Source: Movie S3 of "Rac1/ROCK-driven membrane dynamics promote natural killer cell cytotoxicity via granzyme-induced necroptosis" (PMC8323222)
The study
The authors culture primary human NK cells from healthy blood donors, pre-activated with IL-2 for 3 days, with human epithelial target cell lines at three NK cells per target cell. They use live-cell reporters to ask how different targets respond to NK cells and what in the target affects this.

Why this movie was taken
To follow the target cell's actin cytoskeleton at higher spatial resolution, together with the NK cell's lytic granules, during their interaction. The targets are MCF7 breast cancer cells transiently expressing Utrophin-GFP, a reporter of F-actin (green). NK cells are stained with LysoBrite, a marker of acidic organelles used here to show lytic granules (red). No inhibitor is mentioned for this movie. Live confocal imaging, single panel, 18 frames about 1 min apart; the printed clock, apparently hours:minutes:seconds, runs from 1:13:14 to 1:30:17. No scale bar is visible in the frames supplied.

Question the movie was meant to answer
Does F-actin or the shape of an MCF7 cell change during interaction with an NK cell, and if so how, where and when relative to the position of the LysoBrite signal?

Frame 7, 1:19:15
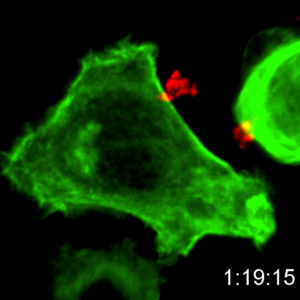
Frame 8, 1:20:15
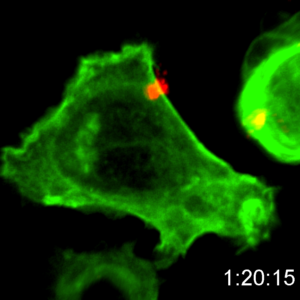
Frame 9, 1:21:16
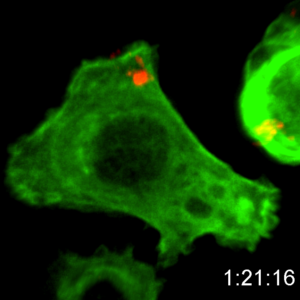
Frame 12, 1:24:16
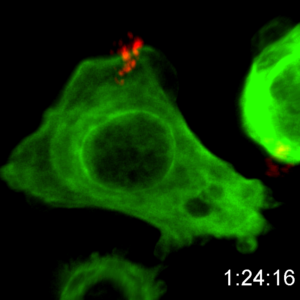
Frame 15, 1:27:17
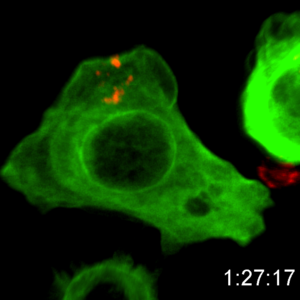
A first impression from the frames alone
The lasting bleb rises where the granules first touched, after they have moved away. Seen: leading granules overlap this flank in frame 7 and straddle it in frame 8, then shift to the upper edge. In frame 12 a faint bulge appears on the original flank, four to five minutes after first overlap, while the granules lie on the other side of the corner. It then enlarges, gains an F-actin rim and does not retract through frame 18. Inference: the membrane or cortex may keep a local weak point from the first encounter, so the bleb would mark where a hit was delivered rather than where the NK cell now is. Known: blebs normally retract once myosin acts on the rebuilt cortex, so an F-actin rim without retraction suggests failed contraction or sustained internal pressure.

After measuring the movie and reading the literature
Cancer-cell bleb appears beside passing killer-cell granules
In one breast cancer cell, a lasting bubble swells along the edge that a killer cell's granules had passed minutes before, but the killer cell's body is invisible and may still be there, so the bubble cannot be read as a memory of the first touch.

Does a target cell bleb where an NK cell first touched it, or where the NK cell is now? This movie cannot decide: the NK body is unlabelled, and there is one bleb on one cell.

The bleb is real. Granules touch the right flank in frame 7 and straddle it in frame 8. The flank lifts in frame 11, a minute earlier than reported, is nearly full size in frame 12, and gains an F-actin rim without retracting through frame 18. The edge below stays put, so this is not drift.

'After they have moved away' holds only for granules, and only by a little: 5-6 px from the flank in frames 9-10, 12 px at onset, 17 px in frame 12, the last roughly 2.6 um by the bar in Fig. 4d. An NK cell is wider than that (established knowledge), so it may still touch the flank (inference).

Evidence on a local weak point is split. Against it, from frame 8 to 11 cortical signal falls 43% on the bleb flank but 51% on an untouched edge, though a plane change at frame 9 clouds both. A smaller bulge also rises and persists at least 119 px from visible granules. The bleb's maximum fits the granules' later dwell. For it, the flank alone loses signal in frames 6-8, before the plane change (only about 10% with a band that follows the edge), and the first lift is close to the first touch. I therefore give the memory reading about 15% and do not call it refuted.

The other movies cannot test an abandoned contact. In 3 of 3 bleb-inducing contacts in S1 and S2 the granules were still there. S1 also blebs at a ruffle no granule was seen to touch. S4, another cell line, shows no lasting bleb at its main synapse. An explanation from edge concavity was tested and came out weak.

The source paper already shows this bleb in Fig. 4d and explains synapse blebs by granule-induced actin loss, especially at dynamic membrane, with osmotic enlargement. Fig. 5 adds granzyme and necroptosis dependence but no bleb positions. What remains is a micrometre-scale offset in one cell. Damage memory is known for T-cell hits, not as a bleb map in the passages read; unretracted blebs are known elsewhere, so six minutes without retraction does not establish failed contraction or raised pressure.

Verdict: real bleb, partly mistimed, most simply the paper's synapse bleb. An NK membrane label with a degranulation reporter over many cells would decide.

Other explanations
1. Local memory of the first hit: about 15%. For: onset y80-95 close to the first touch; early flank-only fall in frames 6-8; only 16% of the perimeter came within 10 px of granules in frames 7-11. Against: the flank stays near granules through frame 10, the maximum fits the later dwell, uncontacted edges also bulge, and the NK body may not have left.
2. Site set by membrane dynamics regardless of contact: about 17%. For: the lower-left bulge; S1's blebs at the right-hand ruffle that no granule was seen to touch; the neighbour's upper-left blebs while its main granule cluster is lower left (granules cross its upper corner in frames 3-6, so not a clean control); the paper's lamellipodium-to-bleb remark. Against: the largest bleb is beside the granules. Curvature as the cause came out weak: the bleb flank is 59% concave against 45% of the perimeter, but the flank below is 70% concave and did not bleb, and the lower-left bulge sits on a mostly convex edge (18% concave).
3. Focus or display artefact: about 3%. No jump at frames 11-13; the rim builds over minutes.
'Failed contraction or internal pressure' is untested: non-retraction is seen for 6 min in one bleb.

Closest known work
Nearest, opened: PMC8323222 (source): same cell and bleb, explained by granule-induced actin loss at the synapse. Left over: the few-micrometre offset between bleb and granules, in one cell.
PMC8410835 (opened): sublethal CTL hits leave damage after transient contacts (pores, nuclear envelope, DNA); the passages read do not concern a bleb at the old contact.
PMC5532237 (opened): bleb site selection by geometry and cortex-membrane adhesion in Dictyostelium; blebs used for migration are often not retracted; no killer cell.
Abstracts only: PMC4632591 (bleb retraction model), PMC11387490 (septin, F-actin, myosin repair domains), PMC13396504 (repair of perforin damage).

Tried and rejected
Drift, bleaching and frame jumps at onset: rejected. Concave geometry as the site cue: tested and weak. Flank-specific actin loss: not seen for frames 8-11, but seen for frames 6-8, so unresolved. Perimeter-chance argument (16%): n = 1 and cannot separate first contact from later dwell. S4 (every second frame from 32 to 94 plus 16 others): faint lobes at upper right, near a second granule cluster, and at edges away from granules come and go; not a clean control.

